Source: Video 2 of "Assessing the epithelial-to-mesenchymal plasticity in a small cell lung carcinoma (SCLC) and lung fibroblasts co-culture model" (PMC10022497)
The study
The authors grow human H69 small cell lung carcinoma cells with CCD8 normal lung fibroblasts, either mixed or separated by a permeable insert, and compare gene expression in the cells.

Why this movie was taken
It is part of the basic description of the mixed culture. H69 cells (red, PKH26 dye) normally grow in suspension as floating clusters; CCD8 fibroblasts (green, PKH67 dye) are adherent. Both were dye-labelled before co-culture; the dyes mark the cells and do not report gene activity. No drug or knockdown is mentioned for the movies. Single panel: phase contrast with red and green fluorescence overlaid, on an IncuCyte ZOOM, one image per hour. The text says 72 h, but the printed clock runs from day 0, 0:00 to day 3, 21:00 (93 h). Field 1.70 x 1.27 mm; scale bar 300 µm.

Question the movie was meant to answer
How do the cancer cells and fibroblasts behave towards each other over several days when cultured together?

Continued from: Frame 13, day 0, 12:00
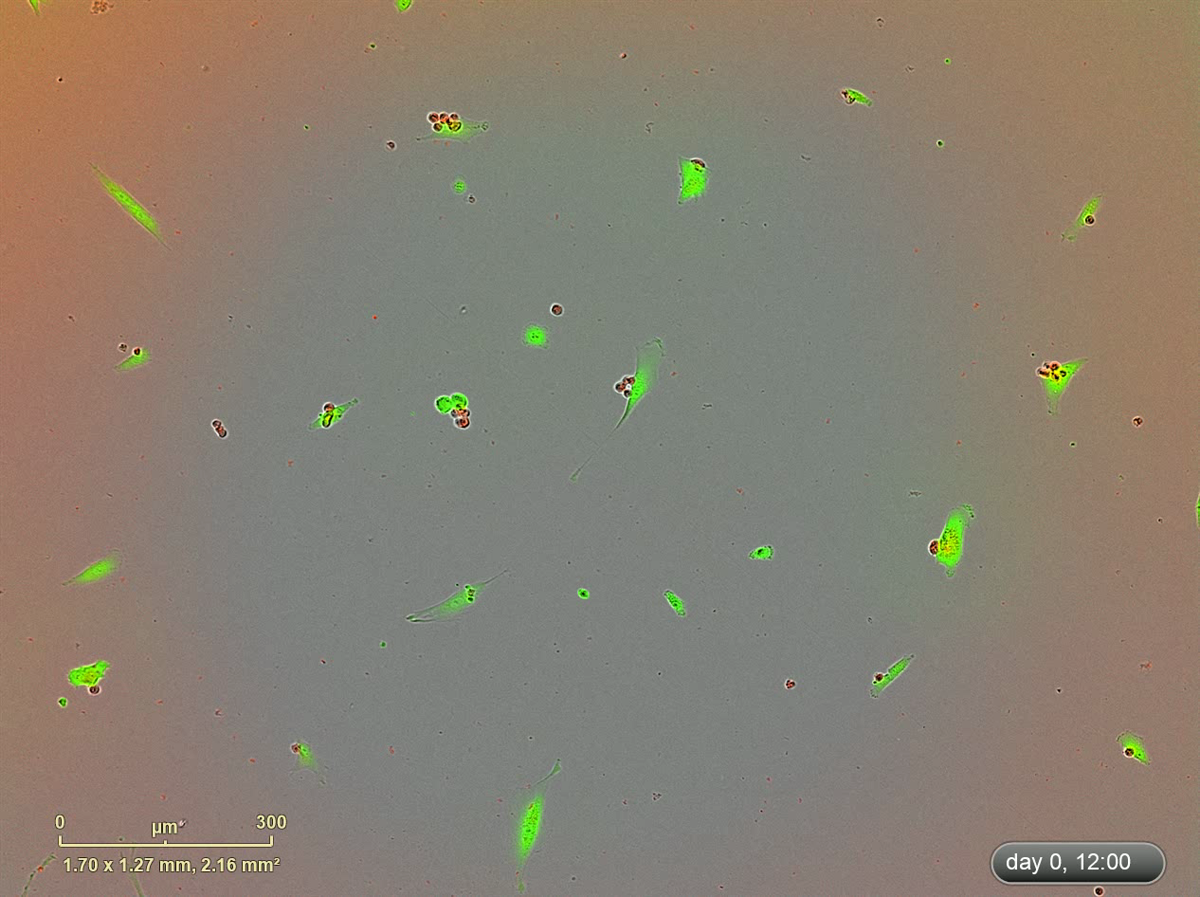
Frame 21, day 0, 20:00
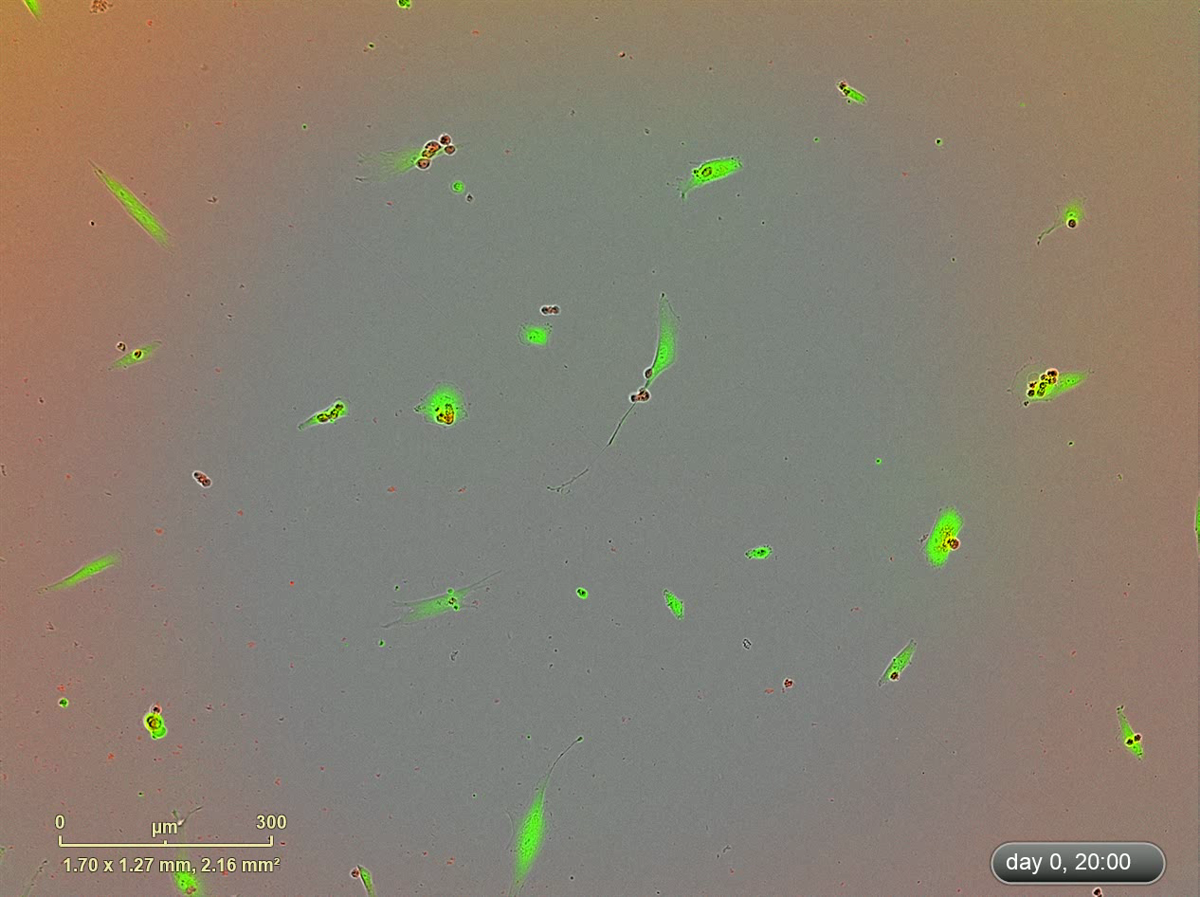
The fibroblast left of centre is respreading after its apparent division, and its H69 cells stayed attached through rounding, cleavage and flattening. Its paired round bodies flattened by 14:00 into one broad PKH67-labelled patch with H69 cells over it. No border between daughters can be made out, so they may lie against each other or may not have fully parted, but a smooth ball giving two equal bodies within an hour still fits mitosis better than simple contraction.

The fibroblasts are still turning and recoiling more than travelling. The central one repeatedly contracted and re-extended, and finished as a long spindle whose H69 cells, four rather than three since about 18:00, are strung along its rear tail, showing that host movement can rearrange tumour cells without detaching them. The double-labelled cell made almost no net progress, yet its H69 cell crossed from flank to over the body. The faint lower-left fibroblast, by contrast, carried its H69 cell about 200 µm, strong support for capture.

A lone H69 cell above centre became a lasting pair by 15:00. Division is likely, since no neighbour was seen approaching, though hourly imaging could miss an arrival.

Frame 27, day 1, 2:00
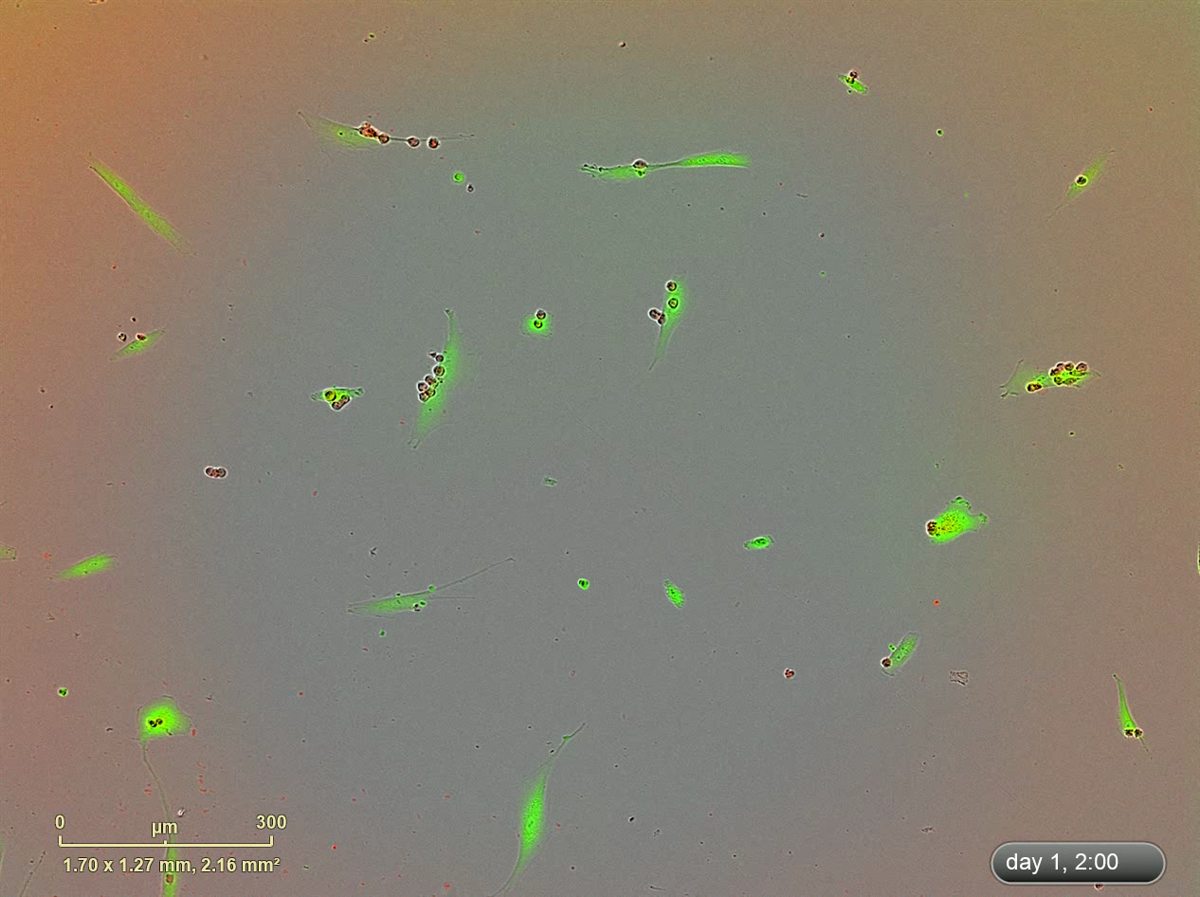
The fibroblasts are now spreading tumour groups out as well as holding them, probably because each H69 cell is anchored to a host surface that is being stretched and retracted. The upper fibroblast advanced and drew its H69 cluster into a spaced row along its rear tail. The central one pulled in its tail, gathering its four H69 cells at its base, then re-extended with two on its body and two at its edge.

The H69 pair above centre has joined the small fibroblast beside it. The pair shifted while that host stayed nearly still, favouring drift and capture; a pair farther left remains free.

Left of centre, the respread fibroblast patch has drawn out since 23:00 into one long spindle-like shape with H69 cells spaced along it, which would fit two daughters still overlapping end to end. The upper-centre fibroblast has stretched into two lobes joined by a narrow bridge; no rounding was seen in the hourly images, so one cell with opposing protrusions and two overlapping cells both remain possible. On the double-labelled cell, the H69 passenger moved opposite the new ruffled front, consistent with rearward surface transport.

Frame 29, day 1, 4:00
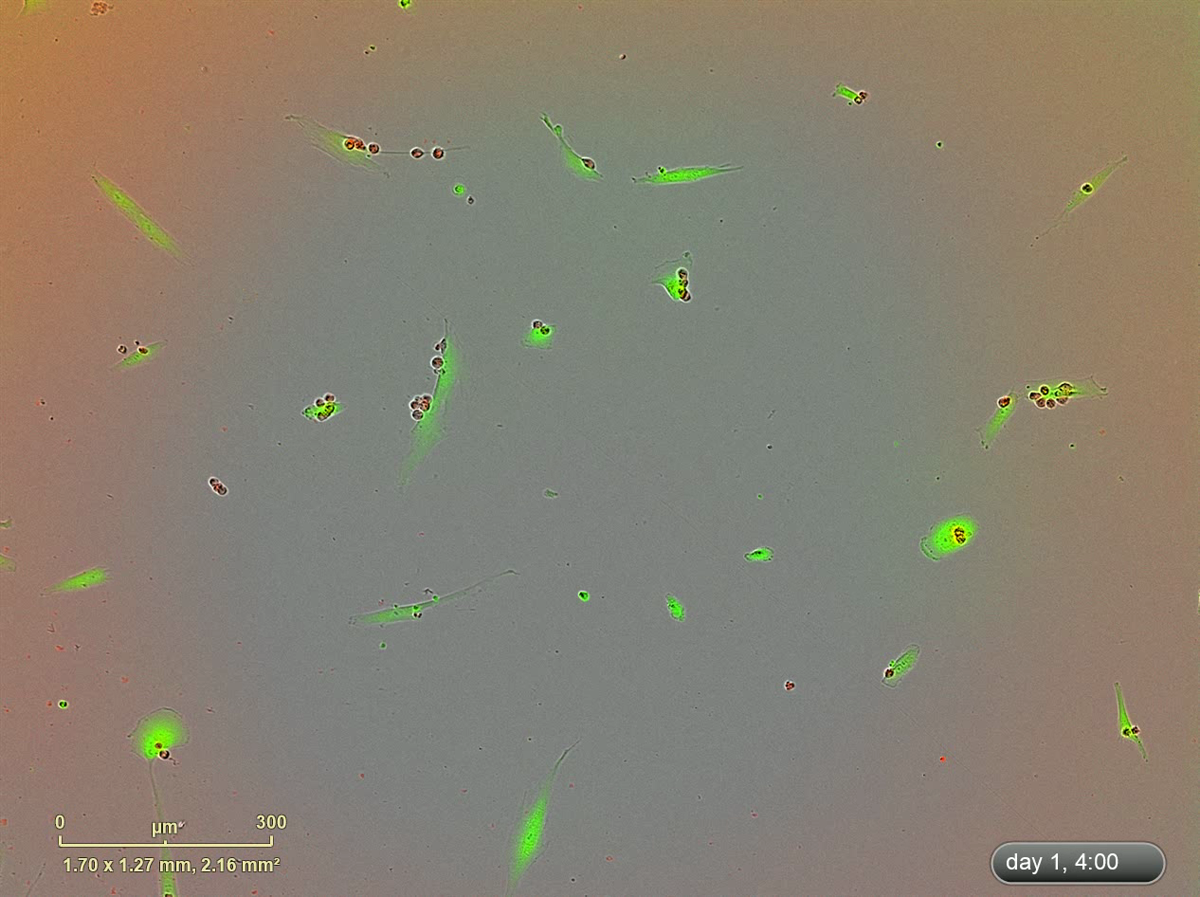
Two fibroblast hosts have each resolved into two separate cells, and their H69 cargo has been shared out with them. The upper-centre pair of lobes kept a bridge at 3:00, then parted: one fibroblast turned upward with the H69 cell and the other kept none. These were either two touching fibroblasts or daughters finishing separation. On the right-hand host, a second fibroblast crawled out from the rosette's edge with a single H69 cell, leaving the rest behind. Since no rounding was seen here, division and earlier overlap both remain possible.

The double-labelled fibroblast reversed polarity, building a lamella where its H69 passenger had sat, and the passenger shifted back over the body. Movement away from each new front strengthens the case for rearward surface transport. The central fibroblast stretched, then recoiled into a compact cell, gathering its spaced H69 cells into a column, probably by contraction. The free pair farther left remains unattached.

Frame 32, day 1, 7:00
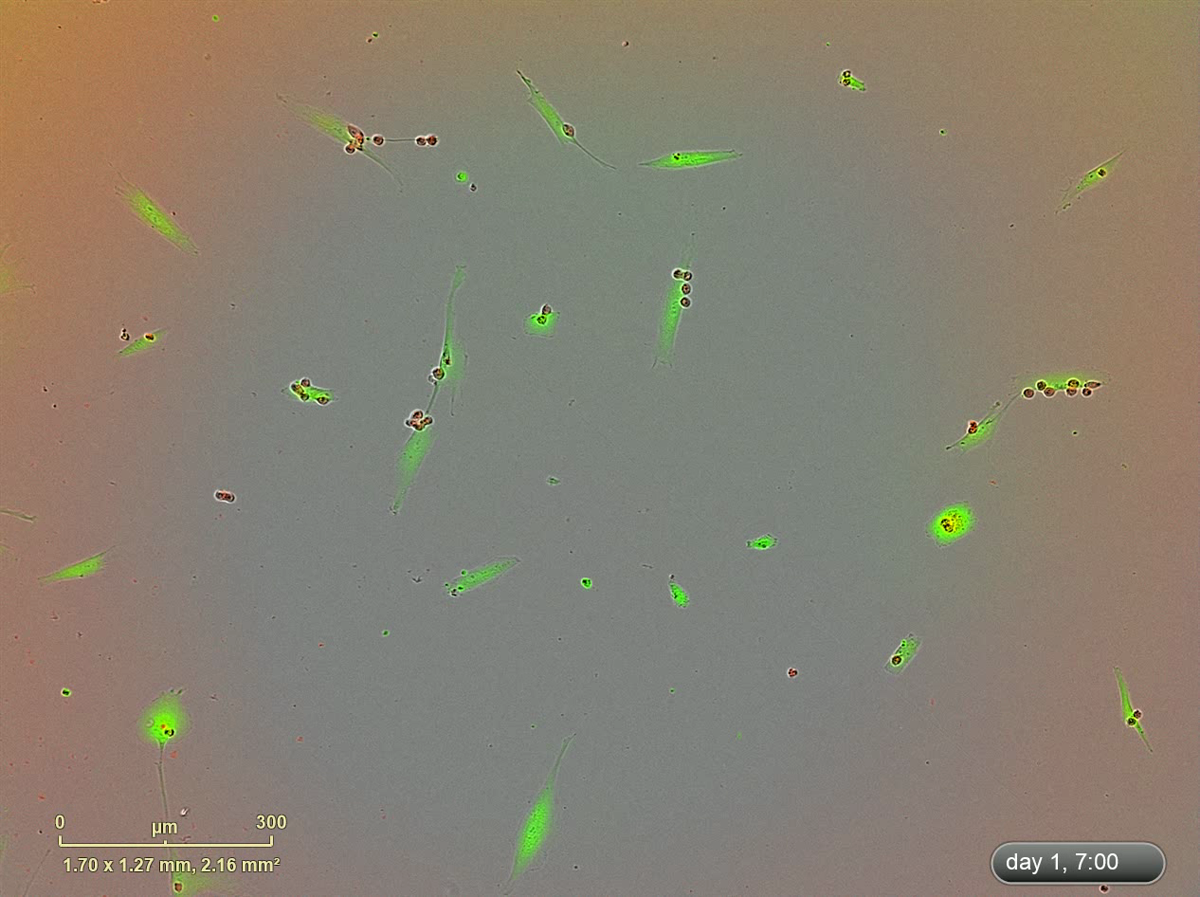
The fibroblast that rounded up at 11:00 on the first day has now given two separate cells left of centre, each keeping its own H69 cargo: four on the lower cell, two or so on the upper. One ball became two bodies, one overlapping patch and then two cells, with no other fibroblast arriving, so division is the best reading. The daughters stayed together for about 18 hours; by 6:00 their bodies had pulled apart in opposite directions, and at 7:00 only a thin strand joins them. Their tumour cells held on through rounding, cleavage and respreading, so mitosis shares cargo out rather than shedding it here.

The central fibroblast went from compact to a long spindle within two hours. Its front extended downward while its four H69 cells stayed almost still and ended up near the rear, so a host advancing beneath its cargo can produce this pattern without active rearward transport. The right-hand rosette has opened into a row along its host as the neighbouring fibroblast moved off, trailing a thin tail back toward it. The fibroblast below centre pulled its body toward the tip of its long process, shedding small fragments behind. The free H69 pair still drifts unattached.

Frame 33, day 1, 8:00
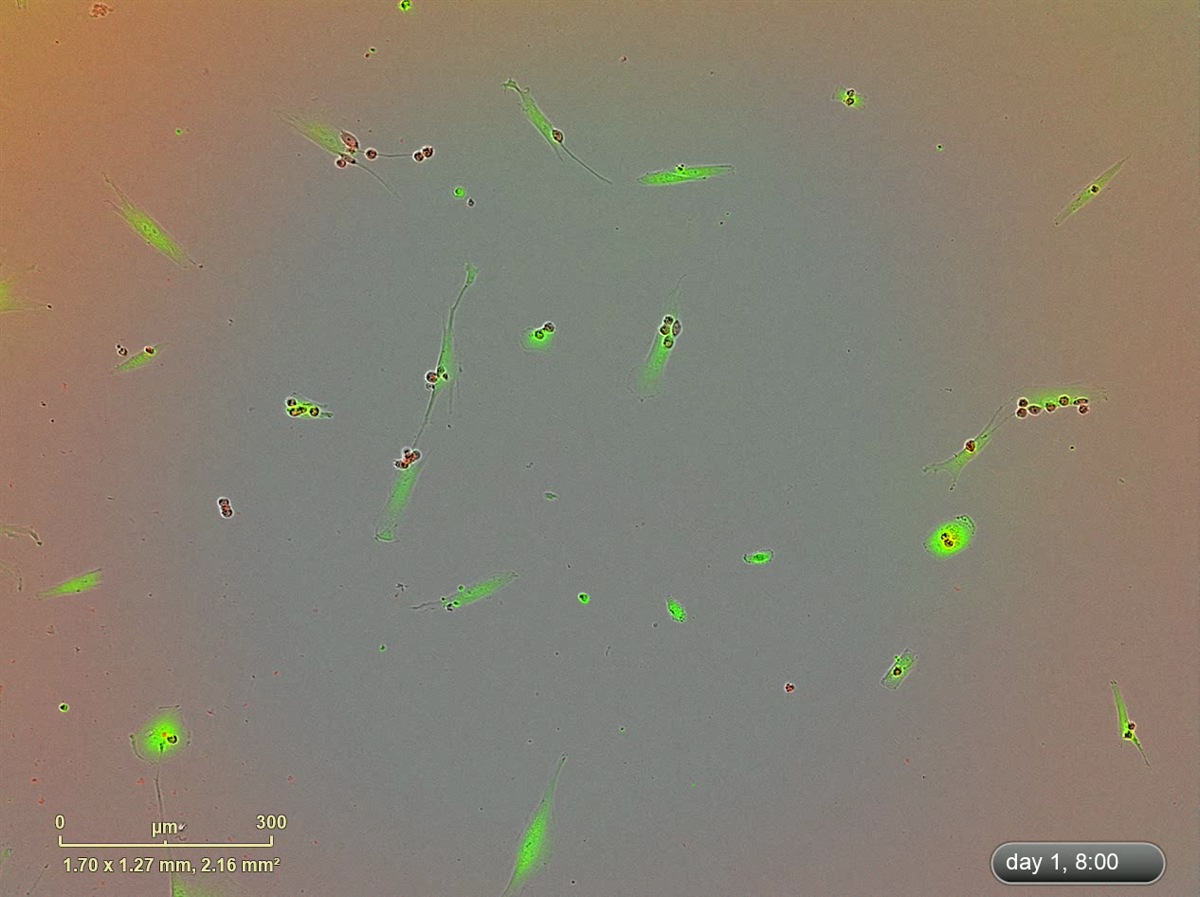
The fibroblasts are moving in the same way but doing different things to their cargo, which complicates my rearward-transport idea. Allowing for a small shift of the whole field, the central fibroblast drew in its tail by roughly 35 µm and broadened its front. Its four H69 cells moved about 40 µm forward with the rear and packed from a column into a clump, so tail contraction probably hauled them. One of the four now looks flattened, perhaps squeezed by its neighbours. By contrast, the fibroblast leaving the right-hand rosette built a forked front while its H69 cargo hardly moved, so that host advanced beneath it.

The two separated fibroblasts left of centre pulled further apart, each front advancing and the gap between their H69 groups nearly doubling. The strand linking them stretched without breaking, consistent with a shared tether, whether left from division or adhesion. The free H69 pair only rotated and remains unattached.

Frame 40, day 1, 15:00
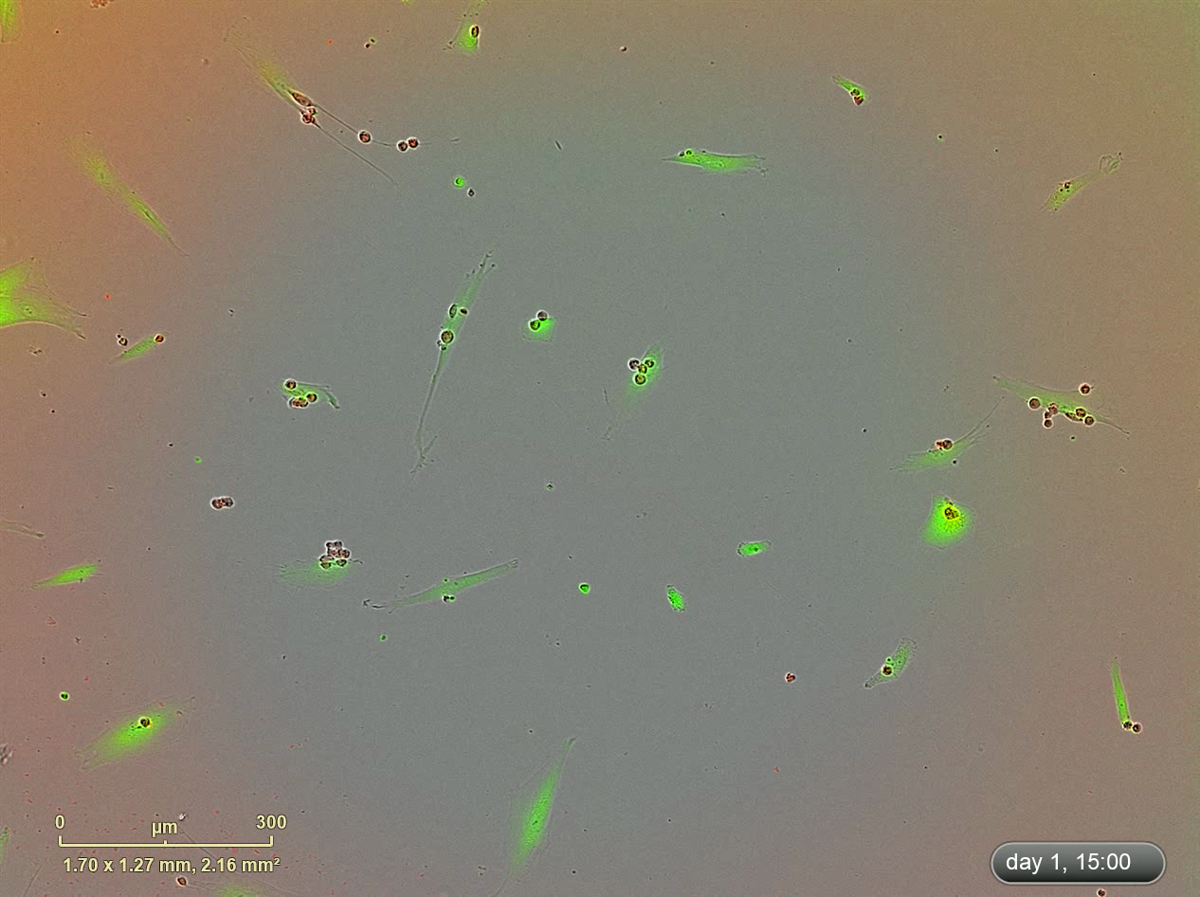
The two fibroblasts left of centre have now separated fully, their connecting strand giving way by 12:00. The lower cell crawled about 170 µm with its H69 group still aboard, while the upper cell kept two tumour cells and a long free tail. Their cargo therefore went with whichever host it was attached to.

The hosts also deform the tumour cells they hold. On the central spindle one or two of the four H69 cells were lens-shaped along the host's long axis for hours, one of them with no tumour neighbour touching it, so stretch by the host surface explains this better than squeezing. The host then shortened within the last hour and pulled all four into a clump, leaving thin retraction strands, and the cells look round again. Rear release with actomyosin contraction fits that sudden step.

At upper left, a fibroblast advanced while three H69 cells stayed almost still along its thin trailing processes, suggesting that some tumour cells can be left behind on a retracting tail. Another H69 cell at its rear has become a tapered spindle, probably drawn out by the tail it holds. The fibroblast below the right-hand rosette now carries two H69 cells instead of one; division is likely, though a hidden cell is possible.

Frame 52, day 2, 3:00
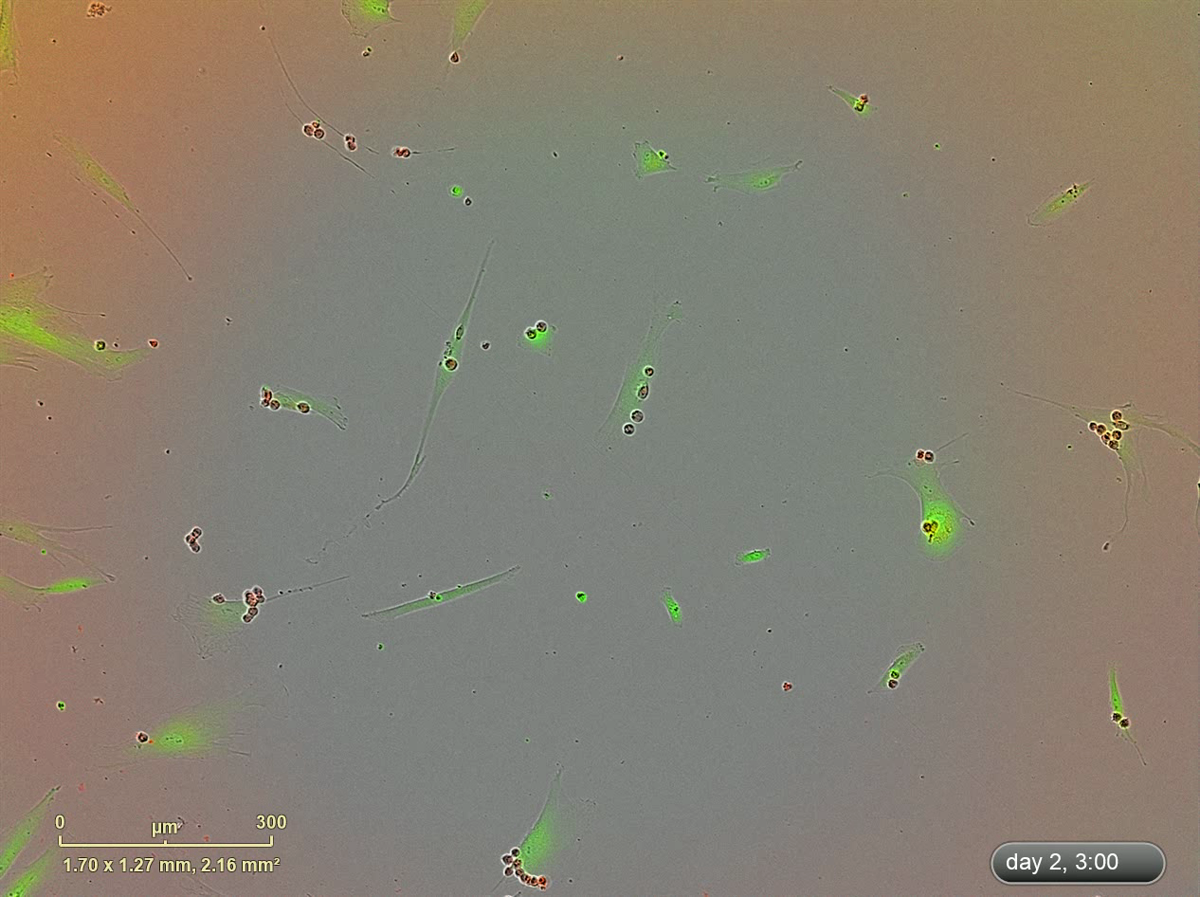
The upper-left fibroblast has crawled out of view, leaving most of its H69 cells strung along the thin processes it had been trailing. Several near its rear also stayed behind, but one tapered H69 cell at the base of the tail travelled out with it. This makes long retraction fibres a plausible route for losing cargo: the H69 cells cling to the stationary membrane strands while the host body leaves.

Recruitment continues elsewhere. An H69 cluster came into view against the bottom fibroblast at about 19:00, and seven or eight cells now line that host's rear edge. The central fibroblast re-extended within four hours, drawing its clump of four into a row that has largely persisted.

The double-labelled fibroblast now answers an earlier question: around 20:00 to 23:00 its H69 cells sat outside its edge while granular PKH26 remained spread through its own body, so that dye does not come from tumour cells lying on top. At right, the neighbouring fibroblast that carried two H69 cells has spread onto it and away from the pair, so fibroblast contacts are forming too. The upper-centre fibroblast became two bodies by 23:00, then two cells; division or earlier overlap could explain this. The free H69 pair became three by 19:00 with no arrival seen, so division is likely without a host.

